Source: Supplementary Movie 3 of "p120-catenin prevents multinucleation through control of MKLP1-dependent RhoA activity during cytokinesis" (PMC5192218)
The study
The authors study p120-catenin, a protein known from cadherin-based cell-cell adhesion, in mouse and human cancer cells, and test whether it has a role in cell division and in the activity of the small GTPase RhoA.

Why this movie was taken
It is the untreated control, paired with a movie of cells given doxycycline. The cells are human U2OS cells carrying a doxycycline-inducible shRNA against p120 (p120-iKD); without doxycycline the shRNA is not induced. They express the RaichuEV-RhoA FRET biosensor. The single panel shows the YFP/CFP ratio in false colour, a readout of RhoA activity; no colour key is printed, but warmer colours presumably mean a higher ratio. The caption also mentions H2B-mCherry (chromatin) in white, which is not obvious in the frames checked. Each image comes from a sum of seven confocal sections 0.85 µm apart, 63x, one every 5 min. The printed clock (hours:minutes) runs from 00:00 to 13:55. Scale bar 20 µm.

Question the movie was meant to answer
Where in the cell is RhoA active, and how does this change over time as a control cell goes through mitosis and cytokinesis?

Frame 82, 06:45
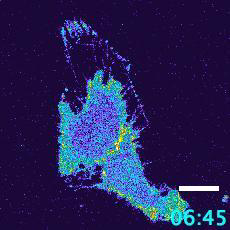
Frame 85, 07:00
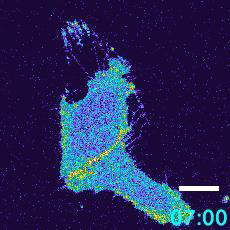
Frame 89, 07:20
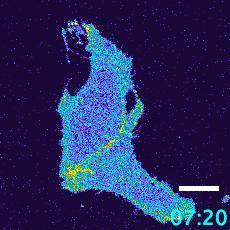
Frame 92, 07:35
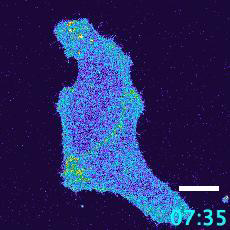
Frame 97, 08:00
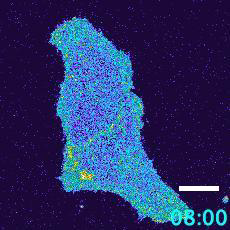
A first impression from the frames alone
The sister contact rotates from an oblique, curved line to a nearly straight line across the pair, and RhoA activity strengthens again once it is straight. At 07:00-07:30 the contact ran obliquely and curved between the two flanks, steeply tilted at about 50 degrees to its later direction. By 11:55-12:40 it lay almost straight across the pair and looked somewhat shorter (my estimate is roughly 43 to 35 µm, with uncertain ends). Both ends moved in opposite senses: the lobed-flank end toward the narrow end, the opposite-flank end toward the far end. The line weakened during the rotation and became prominent again after the contact was straight. A fading furrow remnant would not be expected to turn and then re-intensify. I infer a junction under line tension relaxing toward its shortest path, with RhoA reinforced once it matures. The notes treat border shifts and the taut line separately and do not describe this net rotation.

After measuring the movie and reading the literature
Border between sister cells rotates and straightens
In the one dividing control cell filmed, the line of high RhoA signal between the two daughters swung from oblique to almost straight across the pair over about five hours; its signal also seemed to dip and partly recover, but that is less certain.

This is one pair of daughters, and no second pair in the paper's opened movies can test it (0 of 3). The tests that would give a cause, namely a membrane or cadherin marker, myosin inhibition, laser cutting and separate optical slices, cannot be run here.

After the control U2OS cell divides, its daughters respread into the mother's old footprint and stay in contact. The border appears as a line of raised RhoA sensor ratio. The first reader said it rotates, straightens and brightens again.

The rotation is real. The traced line lies at about 42° until frame 111, 28° in frames 112-123, 15° in 136-143 and 8° in 144-154; an unseeded search agrees. The pair's long axis holds within 105-108°, so the contact turned inside a nearly fixed outline. The last few frames tilt back to 15-19°. The line also lost curvature and, roughly, shortened.

The movement is not a simple swing. First the whole line shifted towards the far end; later only the lobed-flank side came back, by about 27 px. There a lobe and notch changed hands between the daughters. Competition for space fits this at least as well as a cable pulling itself straight, but coincidence in place and time does not show which drives which.

Brightness is less certain. The deepest dimming, frames 108-117, is largely display gain: noise speckles outside the cell fade together with the cell (Spearman 0.94). The ratio of line to neighbouring cytoplasm, which does not follow that gain, falls from 1.58 at cytokinesis to 1.23 and reaches 1.41 at the end. Against this, an all-angle search finds 1.29 at both frame 134 and frame 150, and 1.50 only at 160; some middle windows reach 1.33-1.34; and ratio does not correlate significantly with angle. The border was straight by about 11:00, when its ratio was lowest, so reinforcement did not visibly lead straightening. A tilted interface turning vertical could also brighten the line in a summed stack.

In the one p120-depleted cell, which fails to divide, the line falls to noise level, as expected if it marks a two-cell border.

The paper's Figure 4c shows this cell with the border in an 'Interphase II' still; I found no comment on it. The nearest opened paper measures length, straightness and angular deviation of new MDCK doublet junctions (PMC6756789). Active RhoA at mature contacts is known (PMC11335210), and junctions can straighten while myosin light chain is dephosphorylated (PMC13137838). What remains new is a single sister pair followed from furrow to straight border, with a tentative second rise of RhoA.

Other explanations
1. Line tension relaxing to the shortest path, reinforced by RhoA (first reader; about 25%). For: shorter, straighter, more nearly perpendicular to the pair. Against: the line first translated as a whole; it was straight when its ratio was lowest; ratio versus angle p=0.10. Tests needed: laser cut, myosin II or ROCK inhibition, more pairs; none can be run here. My shortest-chord estimate was spoiled by the overhanging lobe and search border.
2. Optical geometry as the cause of the late ratio rise (about 30% for that part). A tilted or overlapping edge turning vertical would sharpen the line in a seven-slice sum. For: double or Y-shaped edges around frames 108-112. Against: the rest of the edge rises much less. A line-width against integrated-excess test was not run (call budget); slices would be better.
3. Display scaling: explains much of the visible dimming at frames 108-117, not rotation.
4. Noise or trace error in the late rise (about 20% for that part): the all-angle search shows none from frame 134 to 150.
5. Different structures early and late (about 10%): the line can be followed, but windows such as 124-126 are noisy.
6. Fading furrow remnant only: about 5%.

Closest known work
Nearest, opened in passages: PMC6756789. MDCK doublets forming new junctions; length, straightness and angular deviation measured over hours; myosin IIB keeps junctions straight and steady in orientation. Same: changing geometry of a two-cell contact. Differs: epithelial cells meeting after confinement release, not sisters after division; no RhoA activity trace in the passages read.
PMC11335210 (opened in passages): a RhoA-GTP sensor accumulates at lateral membranes of keratinocytes, supporting tension. Differs: no division history or rotation in the passages read.
PMC13137838 (opened in passages): endothelial VE-cadherin linearizes while myosin light chain is dephosphorylated, so straightening does not prove tension.
PMC7815704, PMC5738342 (openings only): lamellipodia remodel endothelial contacts.
Left as new: one sister pair followed from furrow to straight boundary with a RhoA sensor, with a possible second rise.

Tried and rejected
Raw warmth as a RhoA measure: rejected, display gain varies. Straight-template search alone: biased against the curved early line, so a flexible trace was added. Length from hand-set ends: rough only. Minimum chord: corrupted. Movies 1 and 5: too short. Line-width test of the optical rival: not run. Ten searches: none of the titles and openings described a rotating sister contact with RhoA decay and recovery.

